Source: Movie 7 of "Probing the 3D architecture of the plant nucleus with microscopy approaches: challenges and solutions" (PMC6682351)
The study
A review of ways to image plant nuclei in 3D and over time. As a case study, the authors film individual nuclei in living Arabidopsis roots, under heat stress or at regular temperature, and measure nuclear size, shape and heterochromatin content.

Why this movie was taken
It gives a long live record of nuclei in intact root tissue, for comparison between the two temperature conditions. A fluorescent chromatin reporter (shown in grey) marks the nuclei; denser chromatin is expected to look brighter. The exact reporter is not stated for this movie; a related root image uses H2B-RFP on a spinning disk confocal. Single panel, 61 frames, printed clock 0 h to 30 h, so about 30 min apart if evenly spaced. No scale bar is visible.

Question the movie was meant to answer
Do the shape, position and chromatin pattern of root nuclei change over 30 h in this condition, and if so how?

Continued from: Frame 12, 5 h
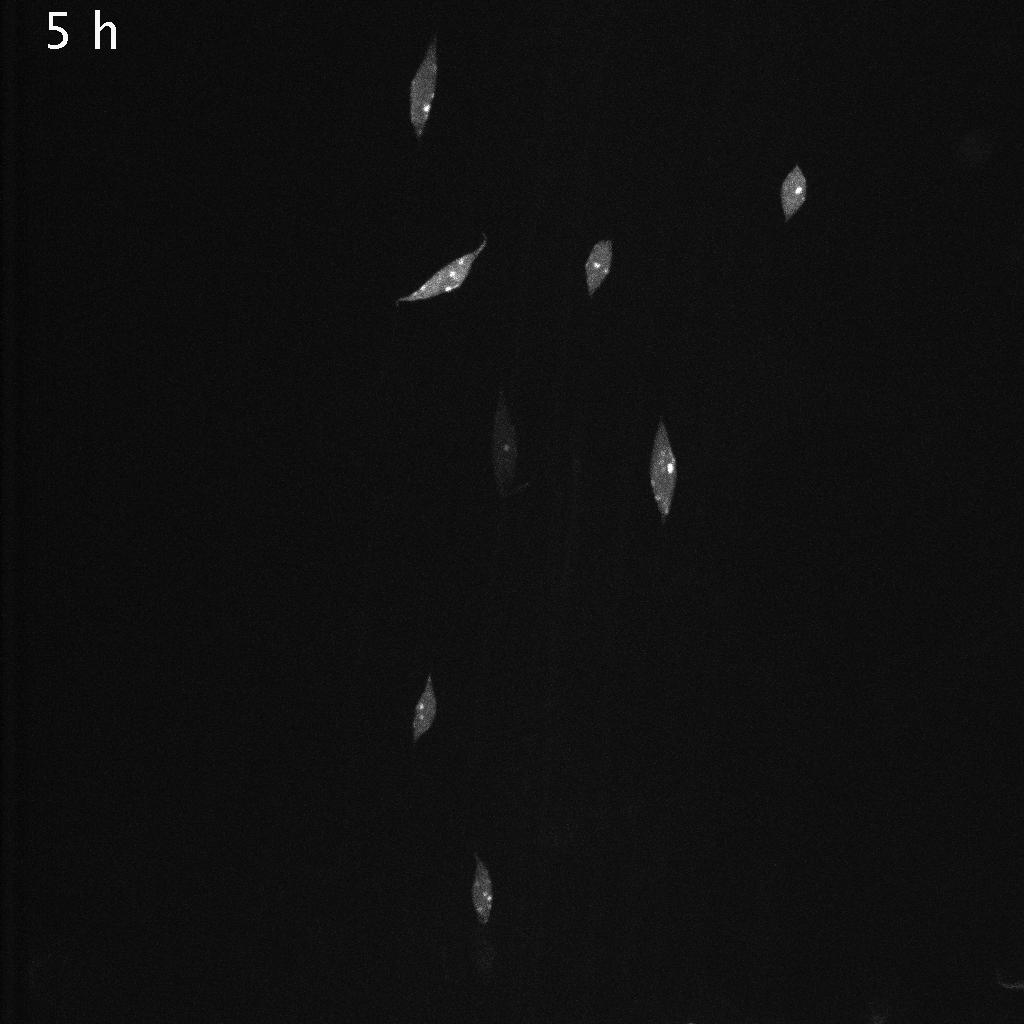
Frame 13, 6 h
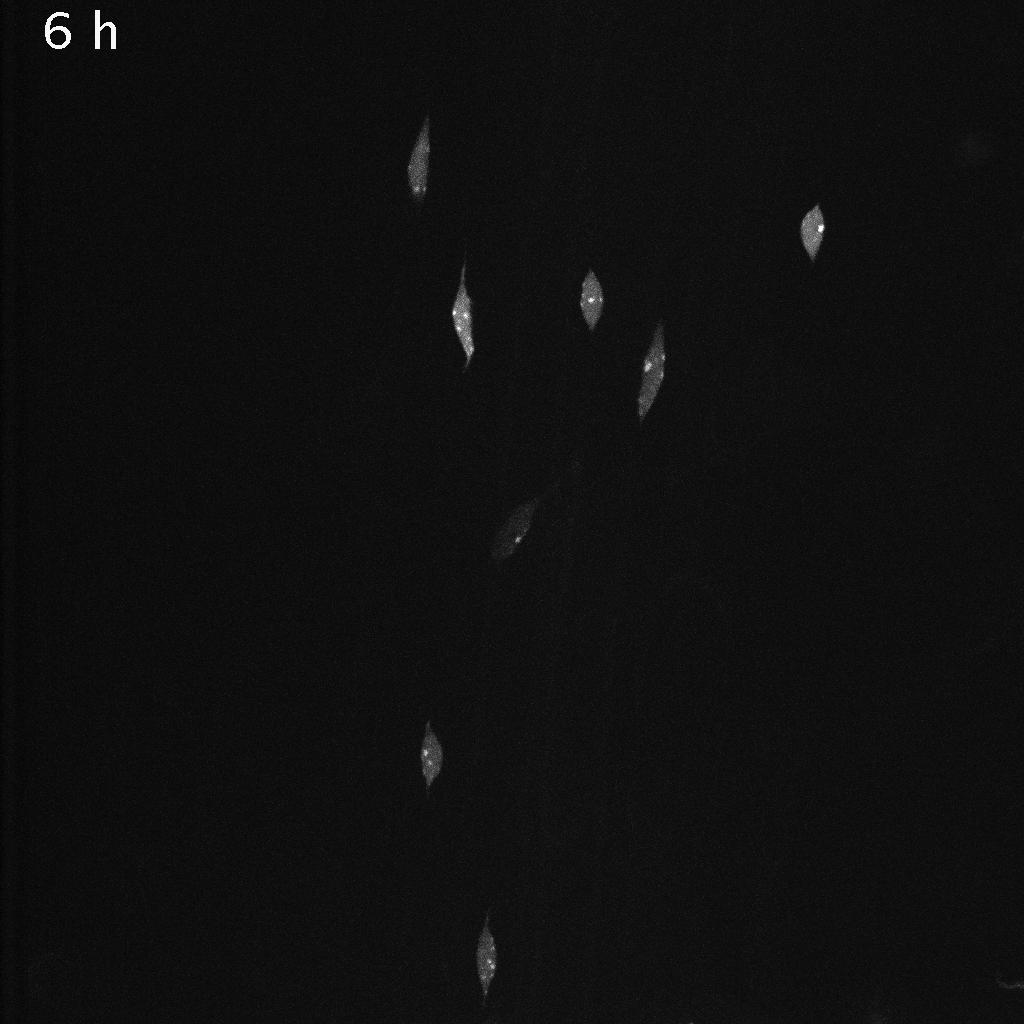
Most cells move their nuclei the same way this time, downward by about half to one nuclear length, while the right spindle climbs by about one. Fixed background structures and these unequal distances argue against root drift. The shared direction could be chance or a common bias in streaming; a single interval cannot distinguish them.

The tailed nucleus has swung back parallel to the others, with both tips still drawn out, so its oblique posture was temporary. The dim spindle now tilts instead, trailing a thin upper tip, suggesting that local pulling, probably along actin strands, also reorients nuclei in other cells.

The right spindle's brightest focus has crossed to the opposite flank, and the compact right nucleus's focus has moved out to its edge. Rolling about the long axis is the simplest explanation, although end-over-end turning of the spindle cannot be excluded. Chromocenters remain compact; the spindle's dimmer signal could reflect depth rather than chromatin loss.

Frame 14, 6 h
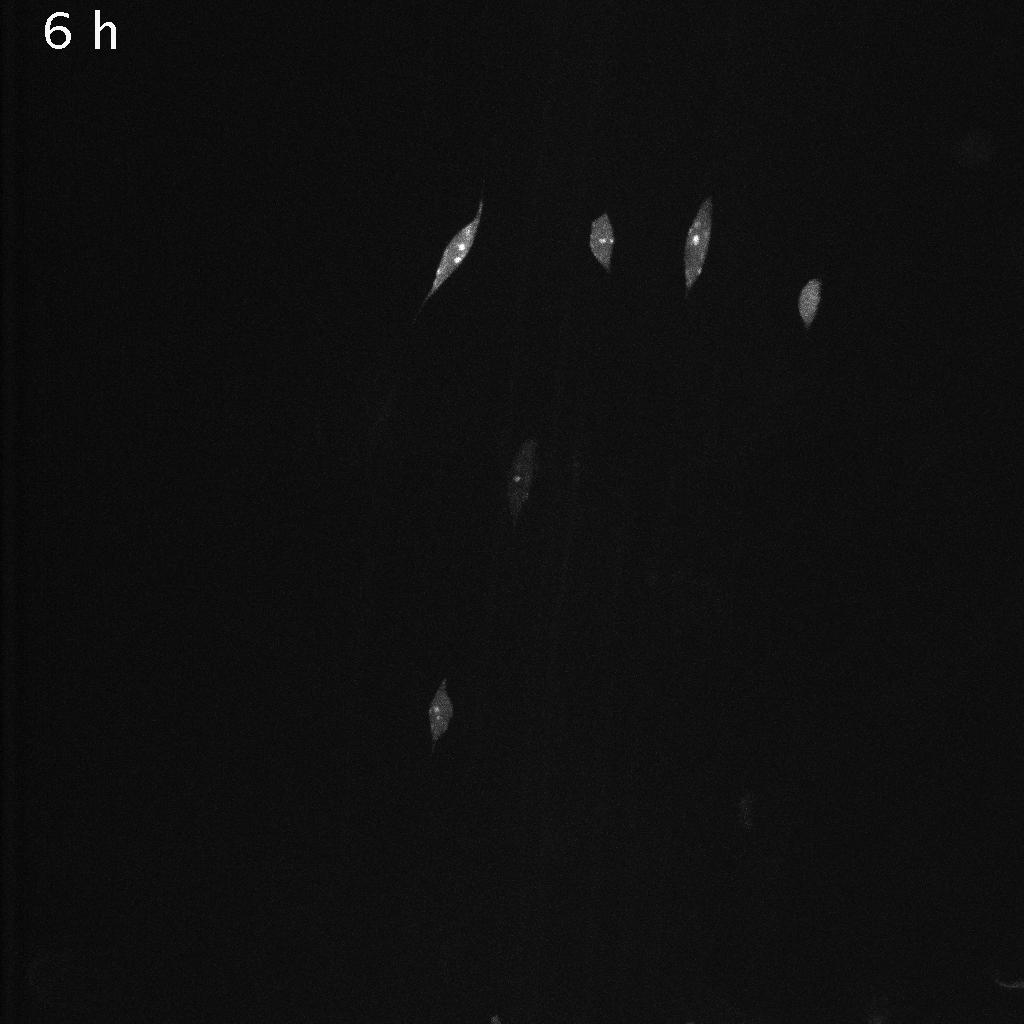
Most cells have reversed the shared downward movement of the last interval. Within an hour at most, the tailed, short, dim and two-focus nuclei each climb about two-thirds to one nuclear length, and the right spindle climbs further. The compact right nucleus descends instead, and the bottom nucleus has probably done the same, leaving only a sliver at the field edge. A lasting common bias in streaming now looks unlikely, although brief coordination remains possible. The left spindle has probably left the field or imaged depth.

The tailed nucleus has swung obliquely again, with both tips drawn into longer threads. Opposed pulling, probably along actin strands, seems to recur in this cell. Its foci remain compact under this stretching.

The compact right nucleus has lost its visible bright focus, the first apparent exception to chromocenter stability. Because that focus was last seen at the edge, rolling or a depth change is the likeliest cause; decondensation cannot be excluded unless it returns.

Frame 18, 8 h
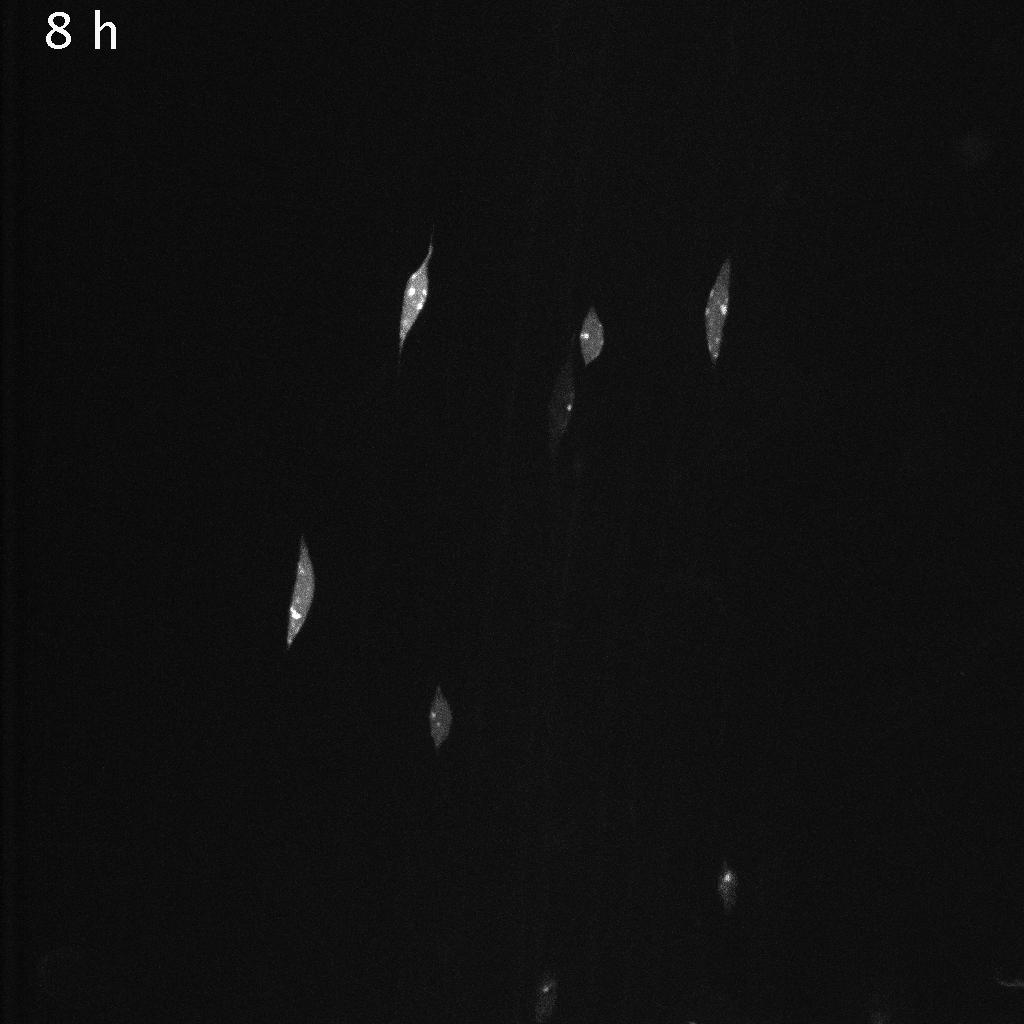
The compact right nucleus has shown its bright focus again, first on one flank, then in the middle, then on the opposite flank. That sequence is what rolling about the long axis would give, and it explains the earlier loss better than decondensation. The nucleus has since disappeared, probably by leaving the imaged depth. The left spindle has returned with its brightest chromocenter still near the lower end, then run down by about two and a half lengths within roughly half an hour.

The short nucleus drops two lengths, climbs back, tilts obliquely, then realigns and descends again, with its main focus now on the opposite flank. Fast reversals and rolling thus continue in single cells. In the latest interval nearly all nuclei descend, by unequal distances, while the dim spindle climbs about one length against them. Background structures stay fixed, so this is not root drift; brief, incomplete coordination or chance remains possible.

The tailed nucleus bends, blunts its lower end, then elongates again with a hooked upper tail, and its chromocenters stay compact. Local pulling, probably by actin and myosin XI-i, continues to reshape it reversibly.

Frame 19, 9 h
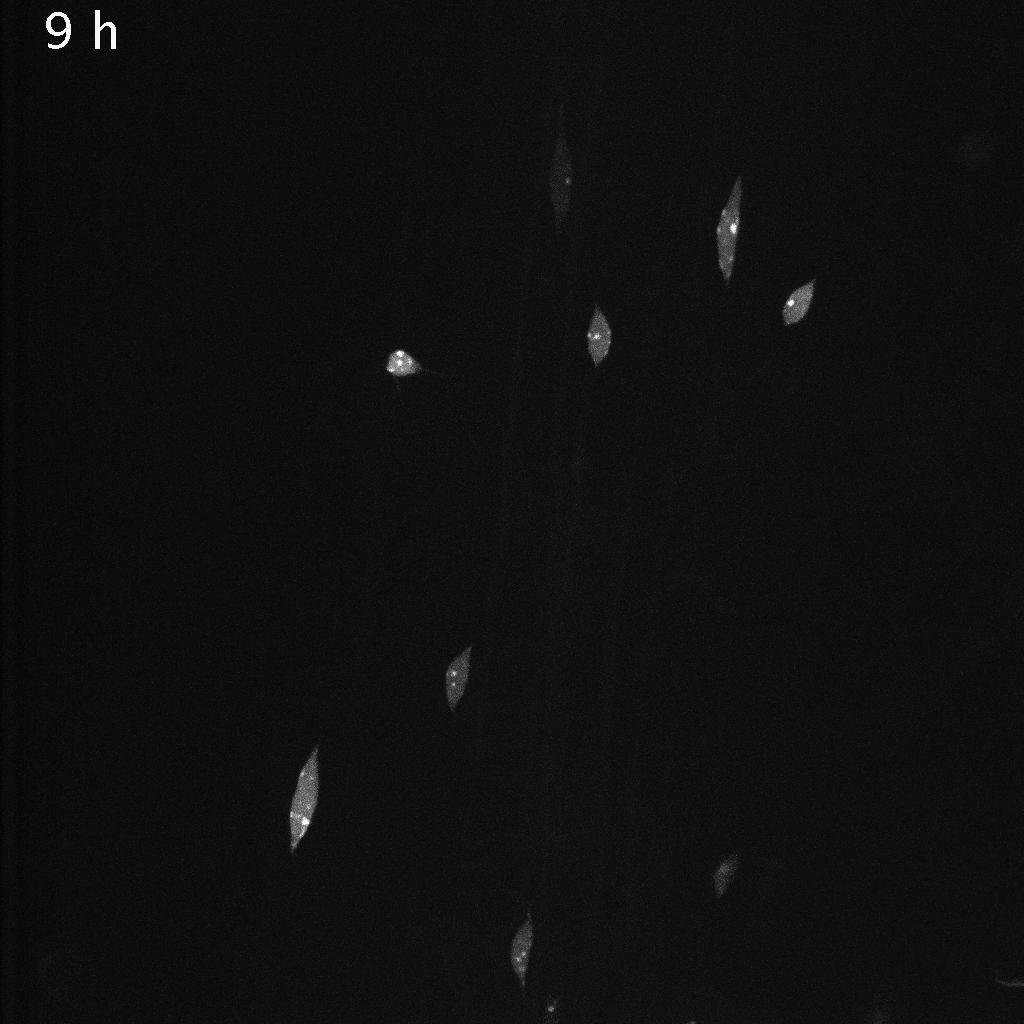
The tailed nucleus has collapsed from a long spindle into a compact, rounded body less than half as long, so its shape probably depends on continuing tension. Fine threads still leave it, one sideways and a fainter one downward, as if it hangs between cytoplasmic strands whose pull along the cell has slackened. Rounding by elastic recoil is one explanation; a spindle turned on end and seen along its axis is another, so a loss of volume cannot be inferred. Several chromocenters now sit close together yet remain distinct and compact, so neither heterochromatin dispersal nor mitotic condensation is evident.

Elsewhere transport is again uncoordinated: within roughly half an hour, the left spindle descends almost two lengths while the dim spindle climbs almost three, and the short nucleus stays put, its main focus moving inward as if it rolled. The compact right nucleus is probably back, with its bright focus intact. The lower-right nucleus has lost its focus while dimming, probably through rolling or a depth change.

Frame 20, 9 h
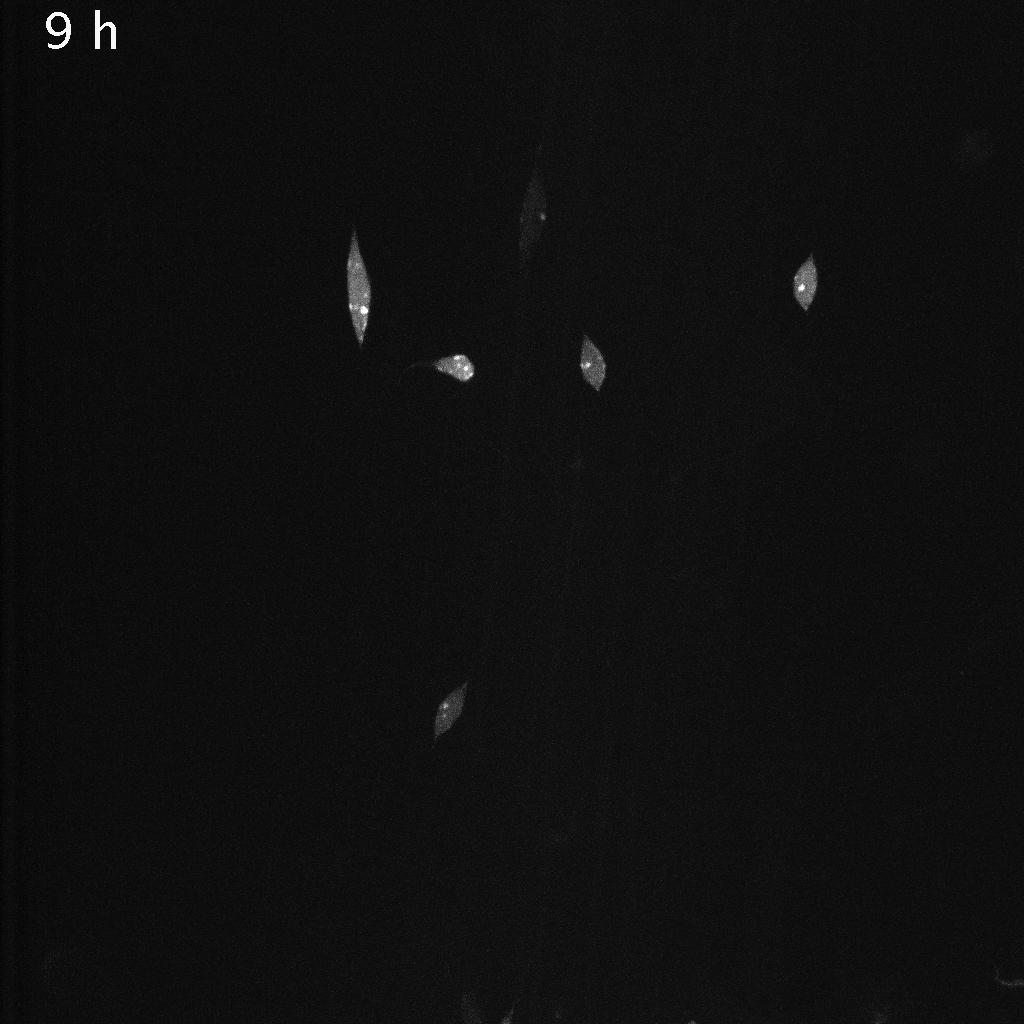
The tailed nucleus has moved sideways, probably across the width of its cell, a change from the mainly lengthwise travel seen so far. Over about half an hour it shifts by about one and a third of its own compact lengths, toward the side its thread had pointed to. It is now a teardrop with a long, curved tail trailing the other way. A cytoplasmic strand across the vacuole could have guided it, with actin and myosin XI-i pulling, though neither strand nor cell wall is labelled. Because it stays compact while lying crosswise, the end-on-spindle explanation for its shortening is weaker. Its foci remain distinct, so chromocenters again survive the deformation.

The left spindle, recognised by its bright focus near the lower end, has reversed and climbed nearly five lengths. The dim, short and two-focus nuclei descend by only a third to half a length, so fast transport remains specific to single cells. The right spindle and lower-right nucleus have disappeared, probably leaving the imaged field or depth.

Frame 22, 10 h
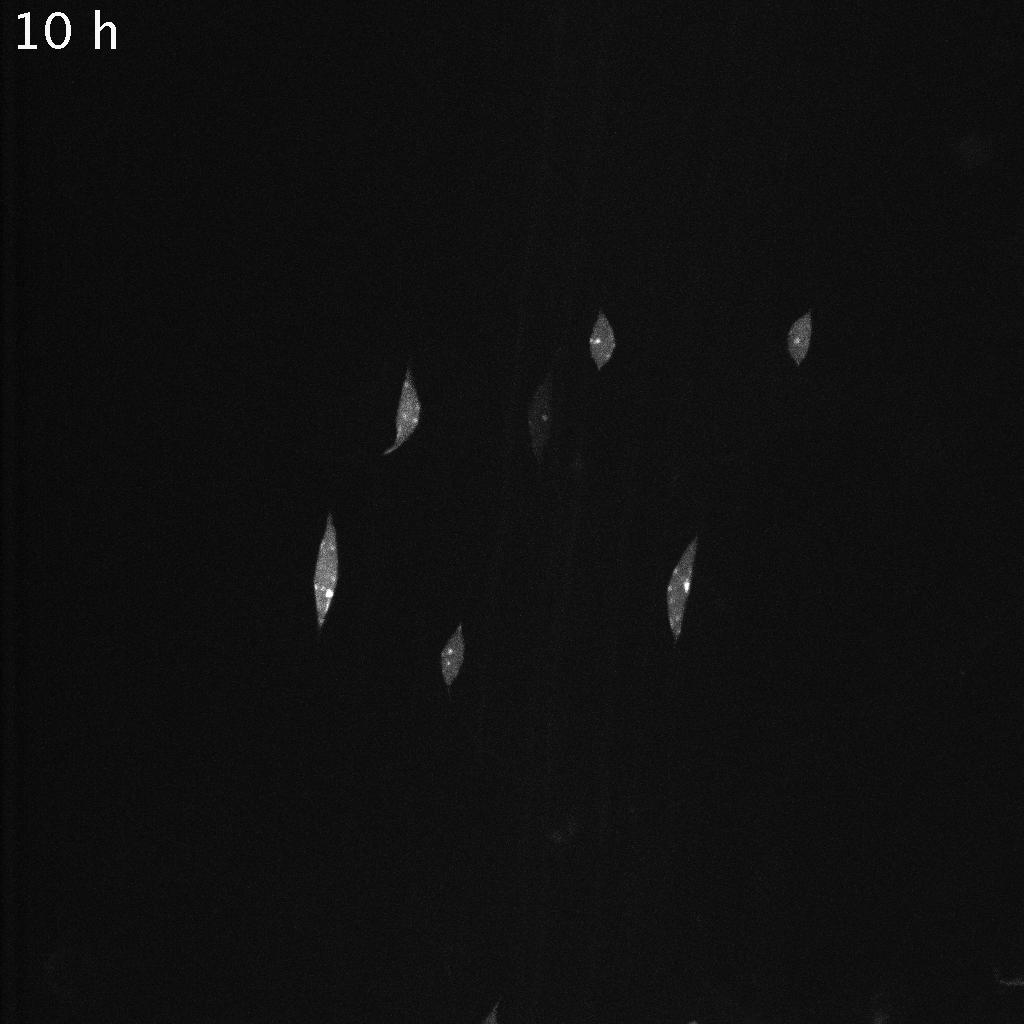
The tailed nucleus has recovered from its rounded state, re-extending into a spindle about twice as long as its compact form. It has moved back sideways toward the side its thin tail had pointed to, and its lower tip is now hooked that way. So the collapse was reversible. Renewed tension on the envelope, probably from actin and myosin XI-i, explains this better than permanent shrinkage. Its foci look fainter but stay discrete; rolling or depth could account for the dimming.

The left spindle climbs about one and a half lengths, then runs down more than four within roughly half an hour. The right spindle is back, its bright focus still on its flank, which favours travel out of view over death, and then descends more than two lengths. Over the same half hour the dim, short, compact right and two-focus nuclei move half a length or less, mostly sideways or slightly upward. Fast transport thus remains confined to certain cells. Chromocenter patterns remain recognisable in both fast travellers.

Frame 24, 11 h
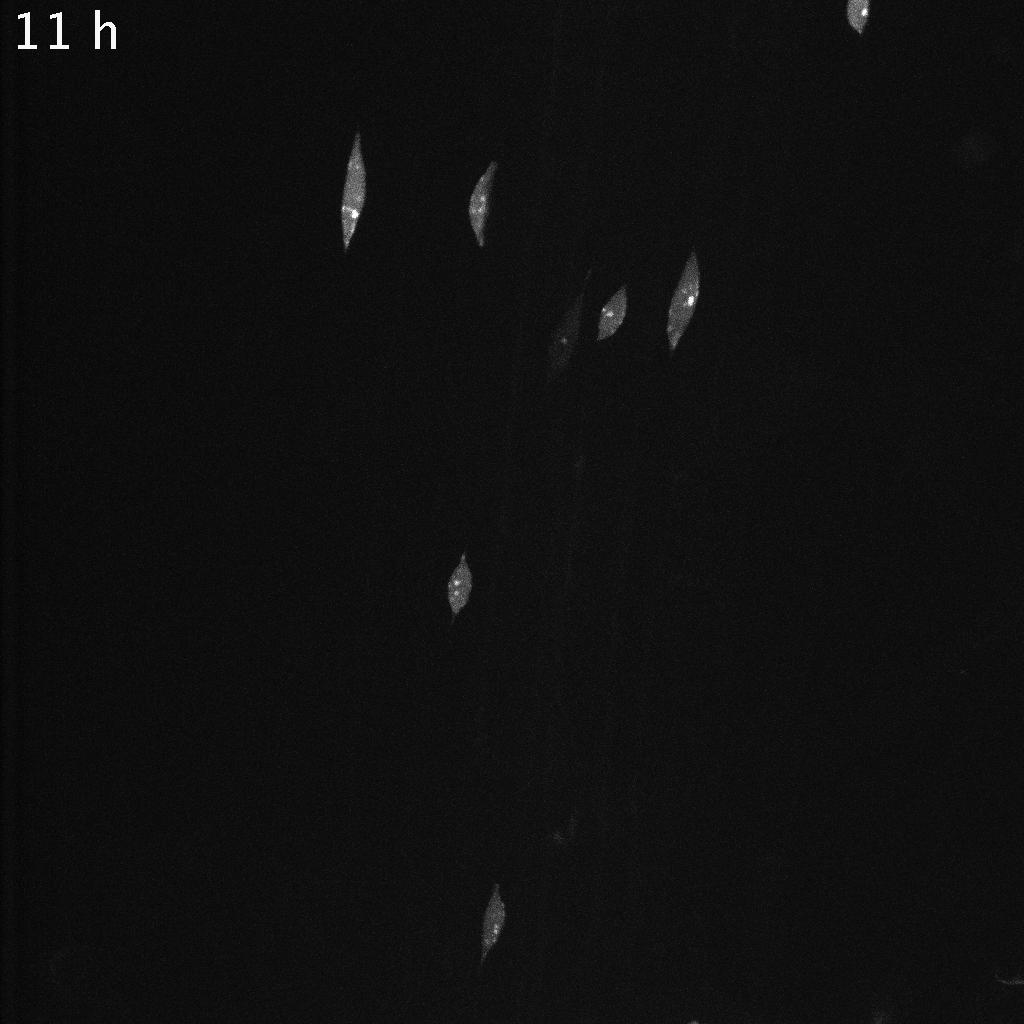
Most cells have moved their nuclei upward over about an hour, again with a shared direction but very different rates. The left spindle climbs about three and a half lengths. The right spindle barely moves at first, then rises about two and a half. The two-focus nucleus rises early and then slips back slightly, while the dim nucleus advances about one length and the short one about half. Fixed background structures argue against root drift; brief coordination of streaming or chance remains possible. A nucleus with a bright flank focus at the top edge is probably the compact right nucleus after a fast run of about six lengths: the same nucleus reached this edge near 3 h and followed the same line near 5 h.

The tailed nucleus shortens to roughly two-thirds of its length, then re-extends as it shifts sideways. Repeated reversible shortening supports changing tension, probably from actin and myosin XI-i. While compact, it and its foci look brighter, then dim on re-extension. Chromatin crowding or thickness and depth could explain this without lasting heterochromatin change.

